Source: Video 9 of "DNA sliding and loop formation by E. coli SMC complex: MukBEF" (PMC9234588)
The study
The author uses purified E. coli MukB, MukE and MukF and TIRF microscopy to ask how this chromosome-organising complex acts on single DNA molecules, with either the DNA or MukB fixed to the surface. No cells are filmed.

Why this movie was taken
It belongs to the tests of what MukE, MukF and ATP do to DNA that already carries MukB. Lambda DNA (48.5 kbp) is tethered by both ends to a PEG-coated coverslip and incubated with 10 nM wild-type MukB at 50 mM NaCl; MukE, MukF and ATP-Mg2+ are then flowed in from a perpendicular direction. The related figure gives an applied force of about 1 pN. One greyscale panel, most likely DNA stained with Sytox orange; the channel is not labelled. The paper calls locally compacted DNA a 'bulb'. The printed clock runs from 0 to 40 s over 121 frames, about 0.33 s apart. Scale bar 5 µm. The file's caption gives only the video number, so its conditions are inferred from the text.

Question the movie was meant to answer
What shapes do the tethered DNA molecules take under these conditions, and do their shape or size change over time?

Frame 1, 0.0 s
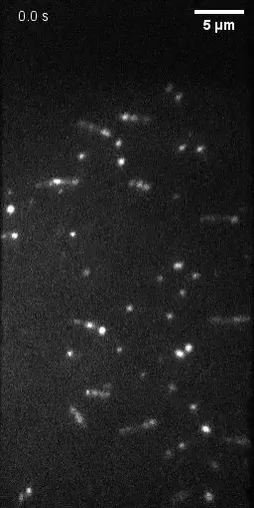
The system is purified MukB acting on single lambda DNA molecules, seen through what is probably a DNA stain; the proteins themselves are not visible. MukB is an SMC dimer: two long coiled coils joined at a hinge, with ATPase heads at the other end. MukF, the kleisin, links the heads and recruits MukE, and in cells the full complex uses ATP to organise the chromosome into long loops. In other in vitro work, MukB alone can bind DNA and gather it into loops, while adding MukE and MukF destabilises bound MukB (PMC8934648). The experiment therefore asks whether MukE, MukF and ATP tighten, move or dissolve the DNA structures MukB has already made.

The DNA starts out heterogeneous. Some molecules stretch about 2–5 µm between their anchors, far short of lambda's roughly 16 µm contour, so they hold much slack or condensed DNA. Several carry uneven mass: one has a bright focus mid-tether, another has one near its middle and a brighter one at its end. These are candidate bulbs, where MukB probably gathers DNA, though thermal coiling could also concentrate stain briefly. Others are fairly even and dim. The many isolated spots could be compacted, closely anchored, singly tethered or broken DNA. One frame cannot show whether any bulb is stable.

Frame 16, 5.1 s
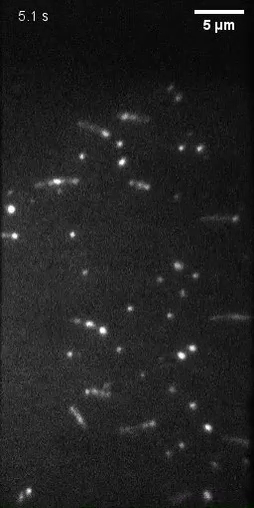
The strongest bulbs hold together over these 5 s, which favours DNA held by protein bridges over chance coiling. The mid-tether focus, and the pair on the molecule with a bulb near its middle and another at its end, keep their places and roughly their brightness. Thermal coils in slack DNA of this length should rearrange within about a second, so MukB probably pins these regions. Weaker lumps behave differently: beads on some short tethers blur and regroup while the ends stay put, as expected of slack DNA in Brownian motion.

The two neighbouring bright spots shift closer and apart without merging, so at least one is probably compacted DNA on a flexible attachment. Around 2.6–3.3 s a diffuse body comes up against a beaded tether, but it is gone by 4.0 s, leaving the tether unchanged; it was probably free DNA or an aggregate passing by.

No bulb clearly grows, travels or dissolves, so there is no sign yet of ATP-driven looping or of MukEF releasing MukB, though the frames do not show when those proteins arrive.

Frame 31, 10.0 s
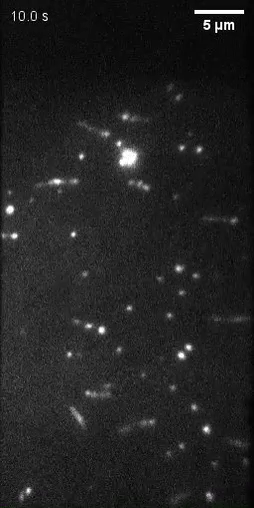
The tethered DNA keeps its arrangement while a large stained body arrives from solution, most likely a DNA–MukB aggregate or tangled free DNA carrying far more DNA than any single bulb. It enters as a diffuse haze at about 6.0 s, passes over the tether with the mid-length bulb by 7.4 s, then becomes compact and very bright. That sharpening probably reflects descent into focus and the evanescent field, not condensation of its DNA. It covers about 8 µm between 6.7 and 8.4 s, then moves more slowly and irregularly, as expected near the surface. By 10.0 s it overlaps an isolated spot, but overlap alone does not show binding. Its path runs mainly along the tether axis, so it is not clear evidence of perpendicular flow.

The mid-tether bulb survives the passage without visible gain, loss or displacement, and the neighbouring bulb pair on another molecule also persists. MukB bridges therefore probably still hold these regions. Weaker beads keep fluctuating, with no directional growth suggesting ATP-driven looping.

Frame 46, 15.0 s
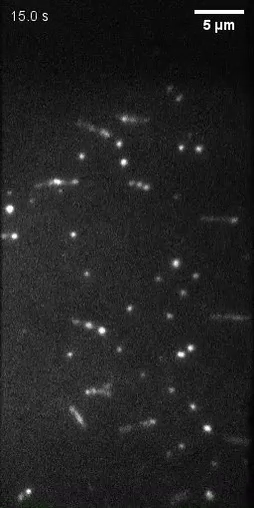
The large DNA body leaves without joining any surface-held molecule, so its overlap with the isolated spot was not stable binding. By 10.6 s it has moved off about 2 µm and become more diffuse; it sharpens again at 11.0 s, fades to a haze by 11.6 s roughly 6 µm further along, brightens a little at 12.0 s and is gone by 12.3 s. This rise and fall during travel fits a body bobbing through the evanescent field better than MukEF dissolving it, although illumination is also weaker on that side. The spot stays in place with no clear loss of DNA, so it was probably already an anchored, compacted molecule.

The mid-tether bulb and the pair on the other molecule still hold position, now for 15 s, strengthening the case for lasting MukB bridges. Looser DNA keeps moving: the beads on the short tether beside the departed body blur together and separate again, and one bright isolated spot wanders about half a micrometre back and forth, as a compacted molecule on a flexible attachment would. These reversible movements show neither loop growth nor net decompaction.

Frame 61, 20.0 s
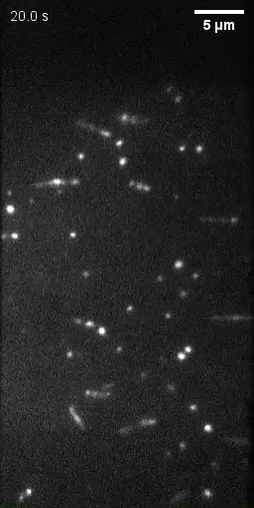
The DNA stays in a quasi-steady state: fixed MukB-dependent bulbs, probably, joined by slack DNA that keeps fluctuating. The mid-tether bulb and the pair on the other molecule have now held place and approximate brightness for 20 s. Yeast condensin in other assays reels in up to about 1 kb/s, which would have moved a large share of a 48.5 kb lambda molecule by now. Nothing comparable appears here, though absent or late-arriving MukEF, or unsuitable conditions, could explain that as well as true inactivity.

Looser regions still rearrange reversibly. The three beads on one short tether merge into a streak by 18.4 s, reappear at 19.4 s and blur again. The wandering compact spot shifts about half a micrometre by 16.0 s and returns. The two neighbouring compact spots remain separate bodies about 1 µm apart, but have lost roughly 13% of their stain signal with no strand growing beside them; gradual loss of dye is a likelier cause than unfolding.

One short beaded tether has a faint side strand throughout; this could be a second molecule lying alongside or a bridged branch, and neither can be excluded.

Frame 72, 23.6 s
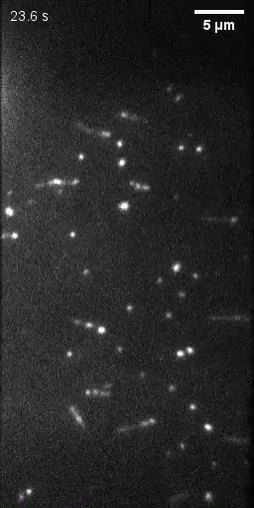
The surface-held DNA keeps its bulbs while more free DNA-bearing material passes close to it, so nearness to other DNA is not enough for these molecules to capture it. A compact bright body appears from solution at 21.4 s. At 22.0 s a more diffuse one lies against the mid-tether bulb, but by 22.3 s it has gone, leaving the bulb and the faint spot beside it as before. A haze about 4 µm further on at 23.0 s gives way to a compact spot 3 µm beyond at 23.6 s. One body bobbing in and out of the evanescent field could explain this sequence, though several separate bodies are possible. Whether the last spot has attached cannot yet be judged.

The slender tether with an end bulb bows sideways by 23.6 s while its bulb persists, so the dimmer DNA remains slack and flexible. The neighbouring compact pair reorients but stays separate. No bulb shows sustained growth or loss. The glow spreading from one edge is probably out-of-focus DNA approaching, or uneven background.

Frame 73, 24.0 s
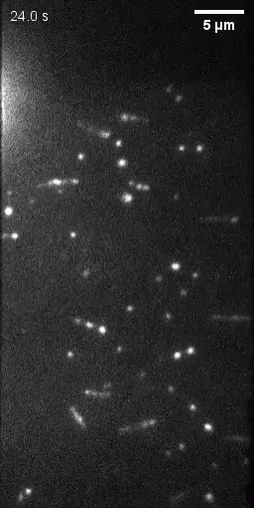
The tethered DNA keeps its bulbs while the free DNA beside it goes on moving. The compact spot that had just appeared near the short beaded tether shifts about 0.9 µm toward it in one frame, so it has not attached rigidly. A single step cannot prove free diffusion, but its size would suit a free DNA coil of roughly lambda length; a loosely held molecule is also possible. It stops about 1.5 µm short of the tether's nearest bead, with no visible joining.

The glow at the field's edge brightens sharply in the same 0.33 s. This makes the static uneven background I allowed earlier unlikely; a large, out-of-focus DNA–protein aggregate is probably approaching from outside the view.

The mid-tether bulb keeps its position, and the bowed slender tether partly straightens around its persistent end bulb. The compact pair separates from about 1.0 to 1.4 µm, within its usual wandering. None of this indicates directed, ATP-driven compaction.

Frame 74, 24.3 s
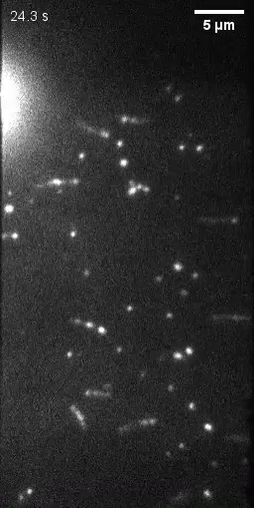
The free compact DNA body has now reached the short beaded tether, the closest approach so far between mobile and surface-held DNA in this part of the field. It makes a second step of about 0.9 µm in 0.33 s and lies less than 1 µm from the nearest beads, with its signal merging into theirs. Two similar steps toward the tether are still compatible with diffusion of a lambda-sized coil, though weak flow could add to them. If MukB is present on either DNA it could bridge the two, but only lasting co-movement would show this; earlier passers-by left without binding. The tether's three beads remain distinguishable, so it has not collapsed around the visitor.

The glow at the edge is now saturated, which supports a very large DNA–protein aggregate arriving and probably nearing the surface. The mid-tether bulb, only several micrometres away, neither shifts nor visibly loses DNA, so the arrival has not yet disturbed its probable MukB bridges.

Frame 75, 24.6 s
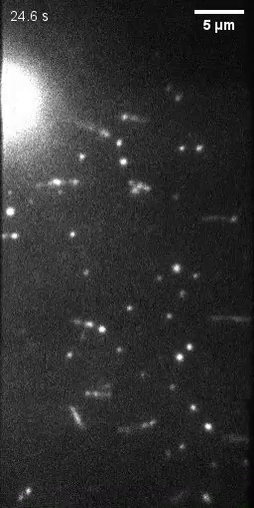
The two-bulb molecule probably touches another piece of DNA: a thin strand about 1.3 µm long now projects sideways from its middle bulb, where none was visible 0.33 s earlier. No second anchor is visible at its outer end, so it may be a passing DNA gripped at one point, probably by MukB in the bulb; a loop or loose end of the molecule's own DNA could look the same.

The large DNA–protein aggregate is entering the field. Its saturated front advances about 2 µm in 0.33 s, and the core spans about 8 µm along the field's edge. A body this big should diffuse only a few tenths of a micrometre in that time, so flow is probably carrying it, roughly along the tether axis; descent into focus and detector saturation could enlarge it too. The slender tether nearest the glow keeps its end bulb, and the mid-tether bulb is unchanged.

At the short beaded tether, the visiting DNA is dimmer and overlaps the beads, which form a looser, irregular cluster. This could be a brief catch by MukB, drifting out of focus or chance overlap.

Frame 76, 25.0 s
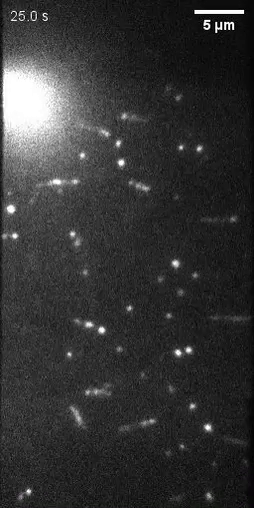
The two-bulb molecule's middle bulb appears to have taken in the side strand: the strand has vanished and the bulb is about a fifth brighter than over the previous few seconds. A DNA piece reeling or collapsing into a MukB-held bulb would look like this, but one frame cannot yet show that the gain lasts, and slack of the molecule's own drawn into the bulb is possible.

The short beaded tether, by contrast, appears to have lost its visitor. Its DNA again lies in one narrow, beaded row, without the extra lobe beside it and with no obvious gain in DNA, so the overlap was probably a chance pass or at most a bridge lasting under a second.

The large aggregate moves about 1 µm further into the field, roughly half the previous step, while its saturated core shrinks from about 8 to 6 µm across and rounds up. Sharper focus or less glare probably explains this better than rapid DNA condensation. The slender tether and the mid-tether bulb remain in place.

A faint body now sits about 1 µm from an isolated compact spot further along the surface; it is probably another piece of free DNA, with attachment untested.

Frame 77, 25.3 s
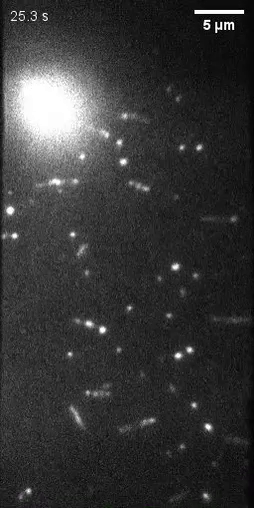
The middle bulb of the two-bulb molecule gains more signal and is now about 30% brighter than before the side strand appeared. Its neighbouring end bulb and dim bead do not lose a matching amount, which favours DNA taken in from outside, or from slack beyond the evanescent field, over transfer between bulbs. MukB bridging is the probable grip, but nothing here reports the protein or ATP use.

The large DNA–protein aggregate is now wholly inside the field, and flow is almost certainly carrying it. Its saturated front advances almost 3 µm in 0.33 s, after steps of about 2 and 1 µm, and its trailing side has cleared the field's edge, so growth or glare alone cannot explain the advance. Its core stays about 6 µm across, with no sign of further compaction, although saturation hides its internal structure.

The slender tether's faint end is lost in the glare, but its end bulb stays in place. The mid-tether bulb also holds, and the short beaded tether keeps its single row, supporting loss of its visitor. The faint body beside the isolated compact spot moves about 0.9 µm farther off and looks elongated, so it has not been stably captured; it is probably a free DNA coil smeared by its own motion.

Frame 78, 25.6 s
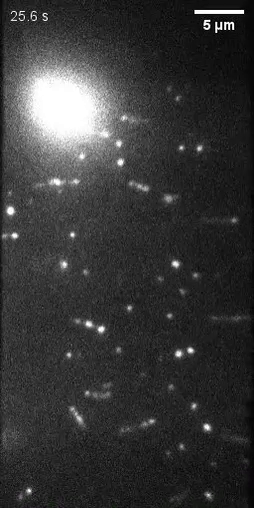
The large DNA–protein aggregate keeps drifting over the surface-held DNA but slows, moving about 1.3 µm after its previous step of almost 3 µm. Its saturated core remains about 6 µm across, so nothing suggests that MukB, with or without MukEF, is condensing it further. The uneven steps could reflect rolling or drag near the surface. Its glare now reaches the slender tether's end bulb, which stays in place and therefore has not been swept away; overlap still cannot show contact. The mid-tether bulb is also unchanged.

The elongated free DNA has left its former position, and a brighter compact body appears about 2.4 µm away. This is a long step for a diffusing lambda-sized coil, so it may be a different molecule. If it is the same one, it moved against the aggregate's drift, which weakens my "almost certainly" for flow: one uniform current cannot explain both.

Another lobed DNA body appears beside a faint isolated spot; its attachment is untested.

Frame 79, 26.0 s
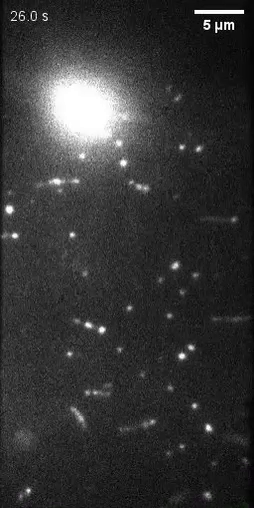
The large DNA–protein aggregate speeds up again, moving about 2 µm in 0.33 s along the same heading with its saturated core still about 6 µm across. A fainter diffuse body near the opposite end of the field shifts about 1.4 µm in roughly the same direction. This agreement partly restores the case for flow, with the aggregate's uneven pace probably reflecting rolling or intermittent surface drag.

Glare now engulfs the slender tether's end bulb. A small bump on the core's rim at that place suggests the bulb remains anchored beneath it, but contact or capture cannot be judged. A neighbouring tether, farther along the aggregate's path, still shows its bulb through the haze. The mid-tether bulb holds its place. The middle bulb of the two-bulb molecule remains clearly brighter than before its side strand appeared, so that gain has lasted more than 1 s.

Both recent visitors, the compact body and the lobed one, have gone, leaving the isolated spots beside them. Neither was therefore stably captured: most DNA that comes close leaves again, and the probable uptake at the two-bulb molecule is so far the exception.

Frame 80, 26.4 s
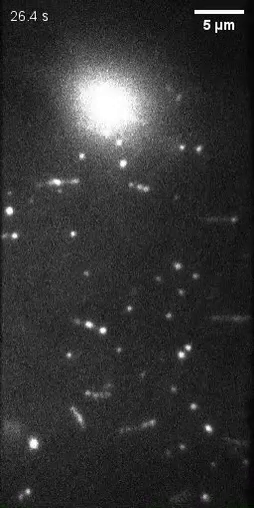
The large DNA–protein aggregate moves another 2.4 µm or so along the same heading, yet still does not visibly drag or reshape the anchored DNA. The small bump on its lower rim stays within about half a micrometre of its earlier place, now below the core instead of near its leading side. A piece of the aggregate should have moved with it, so this supports a surface-held bulb, probably the slender tether's. The next tether's bulb is now hidden by the glare. The saturated core shrinks slightly and its edge softens, more likely from lift or defocus than from DNA condensation.

Near the opposite end of the field, a compact, very bright DNA body appears about 1 µm from where the diffuse body was, while a haze lies on the other side. The diffuse body may have descended into focus with another following; attachment is untested.

The mid-tether bulb holds. Beads on the short tether nearby separate again, consistent with reversible fluctuations in slack DNA and not protein-driven looping.

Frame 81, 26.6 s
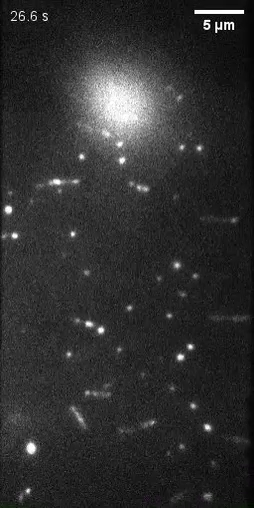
The large DNA–protein aggregate passes over the slender tether without capturing it. As the glare thins, the end bulb reappears within about 0.2 µm of the small bump, with a faint strand trailing from it. This strongly supports the bump being this tether's anchored bulb, and its DNA remains attached with no obvious gain. The next tether now lies under the fading core, where a brighter patch marks its bulb's known place; two faint anchored spots beyond the core's far side are undisturbed.

The aggregate's core dims sharply and loses its uniform saturation while its centre moves about 1.3 µm along the same heading. Such rapid fading of the whole body fits lifting out of the evanescent field better than MukEF dissolving it.

The compact bright body at the opposite end shifts only about 0.5 µm, slightly against that heading, so it is not carried with the aggregate; it may be diffusing or loosely held. The mid-tether bulb persists, and the two-bulb molecule keeps its brighter middle bulb. There is no sign of steady ATP-driven compaction.

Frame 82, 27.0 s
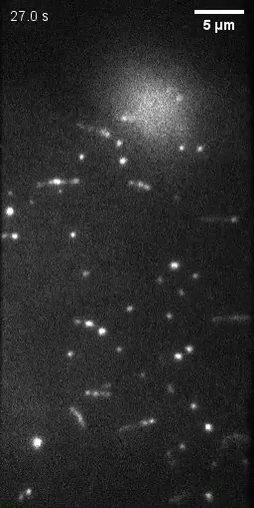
The large DNA–protein aggregate appears to lift away from the surface, leaving the anchored DNA in place. Its centre moves about 3.4 µm along the same heading, a longer step than the last, as its glow dims to a haze. In channel flow, fluid moves faster farther from the wall, so dimming together with speeding up strengthens the case for lift-off over dissolution by MukEF, although weaker illumination toward that side may add a little to the dimming.

The slender tether is now exposed along about 3 µm, its end bulb unmoved, so the aggregate neither tore it loose nor stripped its probable MukB-held DNA. The next tether's bulb emerges with a short tail exactly where the core had its bright patch, and where this tether has been since the start, so it too was passed over and not carried off. A faint isolated spot farther on shows through the haze.

Elsewhere, the compact bright body shifts another 0.9 µm or so, arguing against rigid attachment. A faint tether near the opposite end bows into an arc, showing slack DNA. The mid-tether bulb and two-bulb molecule persist.

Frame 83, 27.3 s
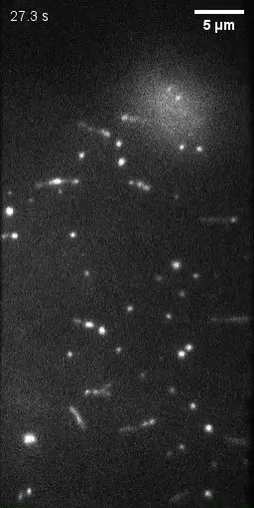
The large DNA–protein aggregate continues to leave without carrying surface DNA with it. Its haze dims again and shifts roughly 2 µm along the same heading, consistent with continued lift-off, though illumination is also weaker on that side. The next tether stays put as the haze moves on, and its dim DNA can again be followed for about 2.5 µm from its bulb, much as before the encounter. Two compact spots within the haze also keep the places they have held from the start and stand out more clearly, as surface-held DNA should when the glow above it thins.

The slender tether's end bulb, the mid-tether bulb and the two-bulb molecule remain, so their probable MukB bridges outlast the encounter. Slack DNA still rearranges: the arched tether flattens into a short, dim streak. The short tether's side strand now seems to meet it in a fork, suggesting a bridged branch, though overlap could look the same. The compact bright body moves about 0.8 µm opposite to the aggregate, so it is not simply following the same flow.

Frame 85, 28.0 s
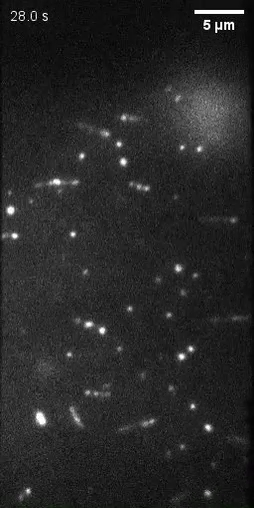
The large DNA–protein aggregate keeps drifting away from the anchored DNA, its haze fainter after moving about 3.4 µm over 0.66 s along the same heading. The two compact spots that were inside the haze now lie near or outside its trailing edge, where they were before it came, so they were not taken up.

The compact bright body is clearly mobile. It moves almost 2 µm roughly along the aggregate's heading, then about 1.2 µm in a turned-back, sideways direction, elongating along that last step as motion smear would produce. A fainter free body nearby also turns sideways, so a local flow across the tethers is possible, but diffusion and tumbling could add to this. It stays about 3 µm from the nearest tether, uncaptured.

On the short tether, the side strand now separates from the beaded row, so the apparent fork was more likely overlap than a stable MukB-bridged branch. The mid-tether bulb is unchanged, and the middle bulb of the two-bulb molecule keeps most of its gain, now for 3 s.

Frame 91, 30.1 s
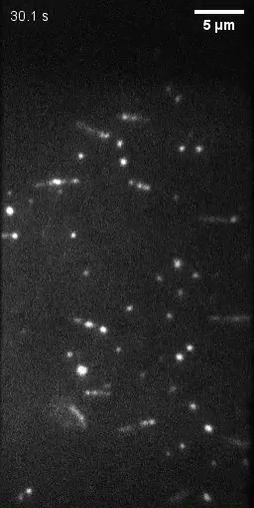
The large DNA–protein aggregate leaves the field by 29.0 s, and the anchored DNA beneath its path remains. The two compact spots, the slender tether and the next tether with its tail keep the places they had before it arrived, so the encounter neither captured nor dislodged them.

Two smaller free DNA bodies keep moving near the surface. The diffuse one becomes compact and very bright in place within 0.33 s, then both fade to haze by 29.3 s. A compact body reappears at 30.1 s, probably the first again. Such quick, reversible changes fit bobbing through the evanescent field far better than cycles of DNA condensation. Both probably drift a net 2–4 µm along the aggregate's heading, which weakens the case for cross-flow. One overlaps an isolated spot without being retained; the other's haze now lies against a short slanted tether, where attachment is untested.

The mid-tether bulb and two-bulb molecule persist for 30 s, while slack beads rearrange without net compaction.

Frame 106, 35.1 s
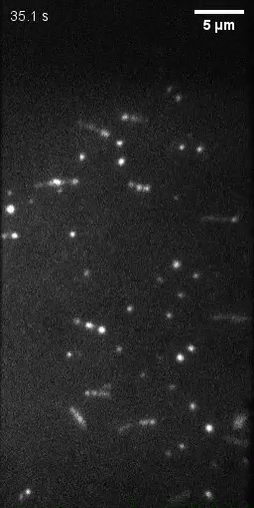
The anchored DNA again fails to keep the free DNA that comes near it, while its own bulbs last. The compact mobile body has left by 30.7 s, and the haze against the short slanted tether clears soon afterwards. The slanted tether remains with no clear gain in DNA, so that contact was not stable capture. Its DNA only bows, straightens and broadens, as a slack chain held at both ends would.

At 33.3 s a lobed body appears about 1 µm from an isolated spot, but it has gone by 34.0 s and leaves the spot unchanged. A diffuse body lies roughly 5 µm away beside a faint tether at 35.1 s. This may be the same DNA drifting past; attachment is untested.

The compact pair closes to about 1 µm and reopens to 1.4–1.5 µm without fusing. The mid-tether bulb and two-bulb molecule persist for 35 s, consistent with long-lived MukB bridges and no detectable ATP-driven looping or MukEF-driven release.

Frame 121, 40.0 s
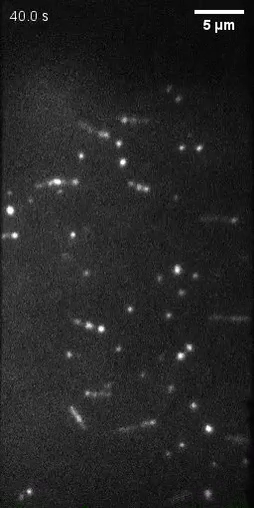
The tethered DNA ends the 40 s movie with its bulbs still in place, joined by slack DNA that keeps fluctuating. The mid-tether bulb keeps its signal within about 5%. The two-bulb molecule also persists, its middle bulb still about 15% brighter than just before the strand appeared at 24.6 s, a step that has partly faded and not a steady growth. Other molecules dim slowly: the compact pair has lost about a quarter of its signal over the movie while staying separate at about 1.0–1.4 µm. Some neighbours have not dimmed, so dye loss is likely but loss of DNA or slight lift cannot be excluded.

The diffuse body beside the faint tether sharpens, moves to the field's edge and is gone by 36.1 s, leaving the tether unchanged. Looser DNA rearranges reversibly: on one tether a bead doublet spreads into a continuous strand, regroups and spreads again. A broad haze at 40.0 s is probably more out-of-focus DNA approaching.

Fixed position alone is weak evidence for MukB bridges. The mid-tether bulb wobbles by only a few tens of nanometres, far less than the wandering spot, so sticking to the surface may also pin it. MukB bridging remains the likely cause of compaction, but no MukB-free control is shown, and MukEF's presence is unconfirmed.

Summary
MukB is an SMC dimer that can bind and bridge DNA. MukF and MukE complete the complex, which in cells uses ATP to help organise the chromosome. Here only DNA is probably stained, so protein action must be inferred from DNA shape.

At 0.0 s the tethered molecules already differ: some carry dense bulbs, others are beaded or even. The mid-tether bulb and the two-bulb molecule persist to 40.0 s, probably held by MukB bridges, perhaps with help from surface sticking. The dimmer DNA bows, blurs and regroups reversibly, as slack polymer does under thermal motion.

Free DNA bodies pass close by at about 3–4 s, 6–12 s, 21–30 s and 33–36 s, and these leave again. One smaller event differs: at 24.6 s a thin strand about 1.3 µm long joins the middle bulb of the two-bulb molecule, vanishes within 0.33 s, and leaves the bulb about 30% brighter. The largest body, probably a DNA–protein aggregate, enters at about 24 s, crosses two tethers and leaves by 29.0 s. It probably drifts with flow and then lifts off, leaving the tethers in place.

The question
Partly answered. The DNA takes several shapes: short tethers of about 2–5 µm with one bulb (mid-length or at an end), with two bulbs, with several beads or with fairly even DNA, plus compact spots of uncertain attachment. From the first to the last 8 s, measured tether spans and bulb positions show no net change beyond about 0.3 µm and 0.1 µm. Signal does change in places. The mid-tether bulb stays within about 5%, the two-bulb molecule's middle bulb steps up at 24.6–25.3 s, and many other molecules dim by 15–30%, including the compact pair. Stained DNA also dims in another movie of this study (video 7), so dye loss is the likeliest cause.

The movie does not show why the DNA is stable. Without a MukB-free control, visible protein or confirmed arrival of MukEF and ATP, it cannot separate inactive MukBEF from absent MukBEF, nor MukB bridging from surface adhesion. Slow change is also untested: in video 6, whose conditions are not labelled, even tethers gather beads over about 40–120 s.

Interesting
1. The two-bulb molecule probably takes in DNA (24.6–25.3 s), and part of the gain lasts to the end. MukB in the bulb may have bridged a passing fragment, or slack or a loose end of the same molecule may have collapsed into the bulb. The brightening is fairly sure; the source is not. Add differently labelled free DNA, vary MukB and salt, and image faster.

2. Tethers bow independently (23.6 and 27.0 s), although bare lambda DNA at 1 pN should extend to roughly 14 µm. Tension in the visible strands is therefore probably well below 1 pN. No tether shows the sustained common bend seen at the start of video 6, so cross-flow was probably weak during filming. I am fairly sure of the slack, less of the flow. Measure transverse fluctuations and track beads; pulling the ends apart would separate slack from bridged DNA.

3. Surface DNA keeps neither the large bodies nor most small ones, even when they overlap it (6–12 s and 24–29 s). MukB might bridge mainly within a molecule, its sites might be occupied, or the bodies might pass at different heights. Non-retention of these bodies is fairly sure, its cause unknown. Track height, and compare with MukB-free DNA and other surface coatings.

